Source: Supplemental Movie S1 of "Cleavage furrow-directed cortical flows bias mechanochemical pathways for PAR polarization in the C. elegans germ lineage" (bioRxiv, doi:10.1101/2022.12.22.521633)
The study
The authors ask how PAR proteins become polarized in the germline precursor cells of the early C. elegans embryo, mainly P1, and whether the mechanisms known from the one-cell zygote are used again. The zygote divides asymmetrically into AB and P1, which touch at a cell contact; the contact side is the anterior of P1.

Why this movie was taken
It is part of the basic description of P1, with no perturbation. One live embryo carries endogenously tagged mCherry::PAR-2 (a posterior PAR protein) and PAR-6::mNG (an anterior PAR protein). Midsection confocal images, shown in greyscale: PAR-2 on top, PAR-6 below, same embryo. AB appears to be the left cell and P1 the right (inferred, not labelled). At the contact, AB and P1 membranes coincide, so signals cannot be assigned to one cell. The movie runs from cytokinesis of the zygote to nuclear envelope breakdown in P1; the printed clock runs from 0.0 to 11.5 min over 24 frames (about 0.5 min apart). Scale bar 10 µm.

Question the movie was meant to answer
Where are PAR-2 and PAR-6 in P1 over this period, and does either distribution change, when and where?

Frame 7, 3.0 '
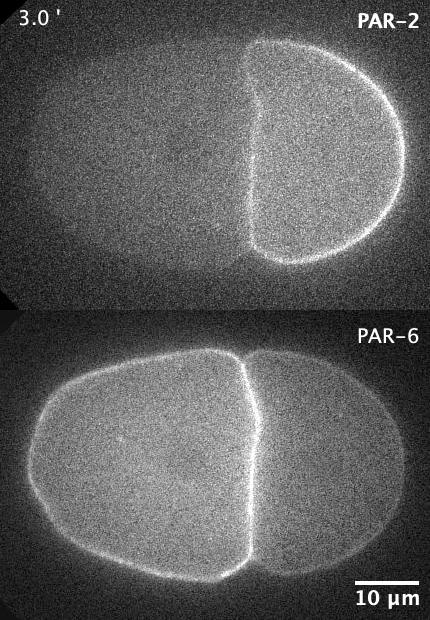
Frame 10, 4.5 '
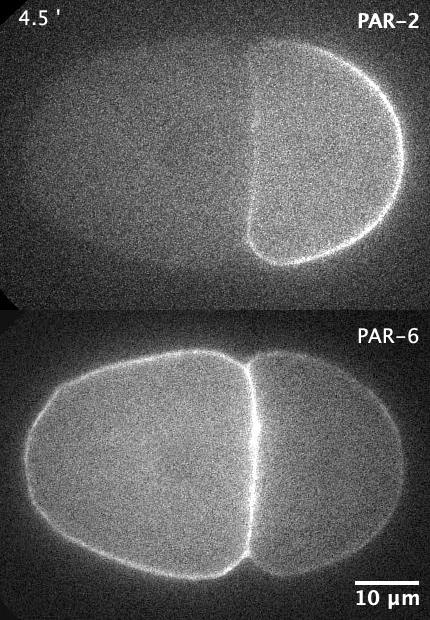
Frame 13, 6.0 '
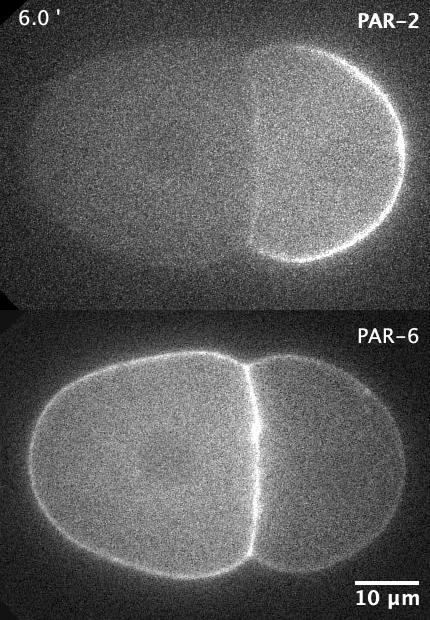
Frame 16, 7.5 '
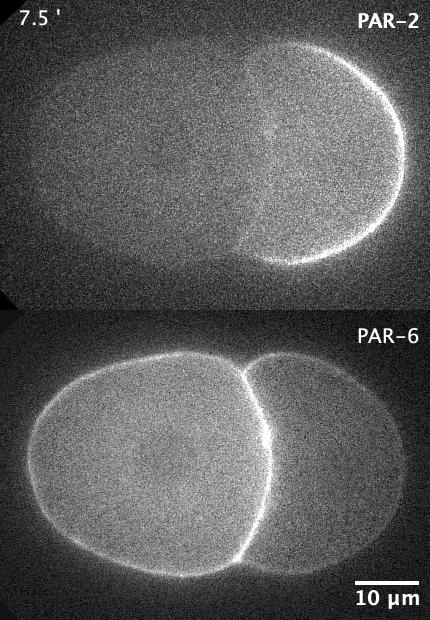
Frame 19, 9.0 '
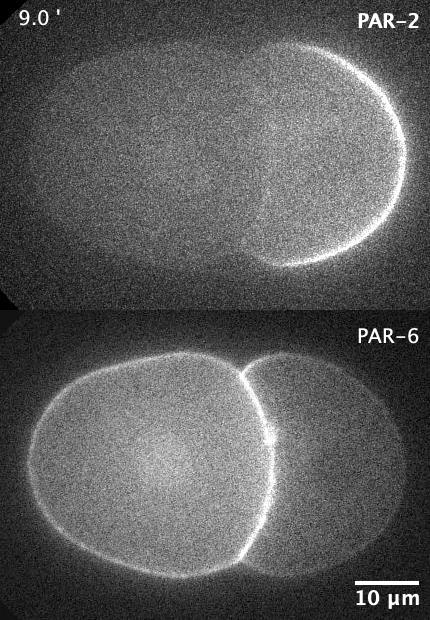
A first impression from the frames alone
P1 loads PAR-6 onto its whole cortex, over PAR-2, then withdraws it from the posterior. P1's free cortex has no PAR-6 above cytoplasm at birth. A thin rim emerges near 3.0 min, surrounds the free cortex by 4.5 min even at the PAR-2-rich pole, then fades posteriorly between about 6.5 and 8.5 min. PAR-6 and PAR-2 transiently share cortex, so mutual exclusion is probably weak or switched off at first, or the early PAR-6 is in a form that does not displace PAR-2. Known biology has two pools, PAR-3-clustered and CDC-42-bound PAR-6. A shift between them with cell-cycle stage is a guess.

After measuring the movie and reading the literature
Worm germline cell briefly mixes opposing polarity proteins
In this one embryo the newborn germline cell briefly carries the 'front' protein PAR-6 around its measured free surface, even where the 'rear' protein PAR-2 is concentrated, and then loses it from the rear; the authors of the movie already reported and measured this in six embryos.

P1, the germline daughter of the worm zygote, is born covered in the posterior protein PAR-2. Does the anterior protein PAR-6 then spread over the same membrane, including the far pole, before withdrawing?

The cause cannot be tested in this movie: it has no perturbation, no single-tag control and one embryo. What can be seen is clear. With the PAR-2 rim as guide to the membrane, PAR-6 exceeds cytoplasm by more than 5 grey levels in 10 of 10 cortex sectors in frames 9-14, and in 0 of 10 at birth or at the end. At the pole, all 8 frames from 9 to 16 lie above all 10 frames measured early and late. The rise is gradual and the loss falls between about 7 and 8.5 min.

Some measurements go the other way. A slight excess is present in 7 of 10 sectors at birth, so 'none' is too strong. PAR-6 and PAR-2 excess correlate weakly over frames (r=0.43, p=0.04), as bleed-through would. But the PAR-2 rim is about equally bright throughout, though partly saturated, while PAR-6 goes from 1.5 to 10.7 to -2.0. P1 cytoplasm dims more than AB, for reasons not tested, while the AB rim persists in the 6 frames where it could be measured. In Movie S3 a faint rim is visible by eye, but my measure never becomes positive, and PAR-3 shows part of the same trend. It is not counted as a repeat. Movie S4 has no PAR-6.

The finding is the paper's own. The text states the overlap and segregation after about 7 min. Figure 1D averages six embryos, Figure S1B plots the posterior rise and fall, and Figure 7 draws it. Figure S6C adds that PAR-6 is higher near the contact than on the outer membrane at 5 min, so loading is only relatively uniform.

On interpretation, transient shared membrane is shown. Weak early exclusion is an inference from this movie, supported by others' experiments: PAR-6 stays around P1 only when both flow and PAR-3 phosphorylation are blocked, and in PMC13170641 WEE-1 inhibition brings clearance forward, even with actin disrupted. The alternative, an early PAR-6 form that does not displace PAR-2, has a basis in zygotes (PMC5563072) but is untested here.

The nearest paper is the source itself, and nothing is left as new. The claim covers one embryo here and six in the paper, P1 only.

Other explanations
1) mCherry::PAR-2 bleed-through. For: same rim position; frame correlation r=0.43, p=0.04. Against: PAR-2 rim is about as bright in frames 1-3 and late as mid-movie, but the PAR-6 excess is 1.5, 10.7, -2.0; separate emission filters; PAR-6::mCherry with GFP::PAR-2 shows the same late clearance. No untagged or single-tag control in this movie. About 3%.
2) Haze, autofluorescence, focus or bleaching. Against: AB rim is kept in 6 of 6 measurable frames; six embryos agree. Caveat: P1 cytoplasm falls more than AB. About 3%.
3) Early PAR-6 is in a PAR-3-bound, inactive form that does not displace PAR-2. For: such a pool exists in zygotes (PMC5563072); PAR-3 puncta lie across P1 at 6.5 min. Against: nothing here separates pools; in Movie S3 PAR-3 is punctate and weak on the free cortex. Possible contributor, about 15%, not exclusive of the best explanation.
4) Late flow alone. Against: nmy-2(ts) P1 cells still polarise PAR-6 (n=7). About 5%.

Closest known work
Nearest: 10.1101/2022.12.22.521633 (source preprint, opened): same strain, this movie, same conclusion. Nothing is left as new in the observation.
PMC13170641 (Sci Adv 2026, passages opened) and preprint PMC12632793 (passages opened): same P1-P3 overlap and clearance 'as previously described', explained by low CDK-1-dependent feedback in newborn cells. Differs: perturbations test the mechanism.
PMC5563072 (passages opened): PAR-3- and CDC-42-dependent aPKC assemblies and aPAR/pPAR overlap in zygotes with PKC-3 inhibited. Differs: zygote and perturbed.
PMC4319824 (not opened, abstract only): CDK-1/cyclins and PAR-6 stabilisation in the early embryo.

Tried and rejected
Tested as sole causes and not supported: bleed-through, global bleaching, PAR-6 saturation, duplicated frames. Gaussian fits failed. Movie S3 rim test failed to show a positive PAR-6 rim in two versions, so S3 is not counted as a repeat. A later fall at the pole than on the flanks is one frame in one embryo. Movie S4 lacks PAR-6.

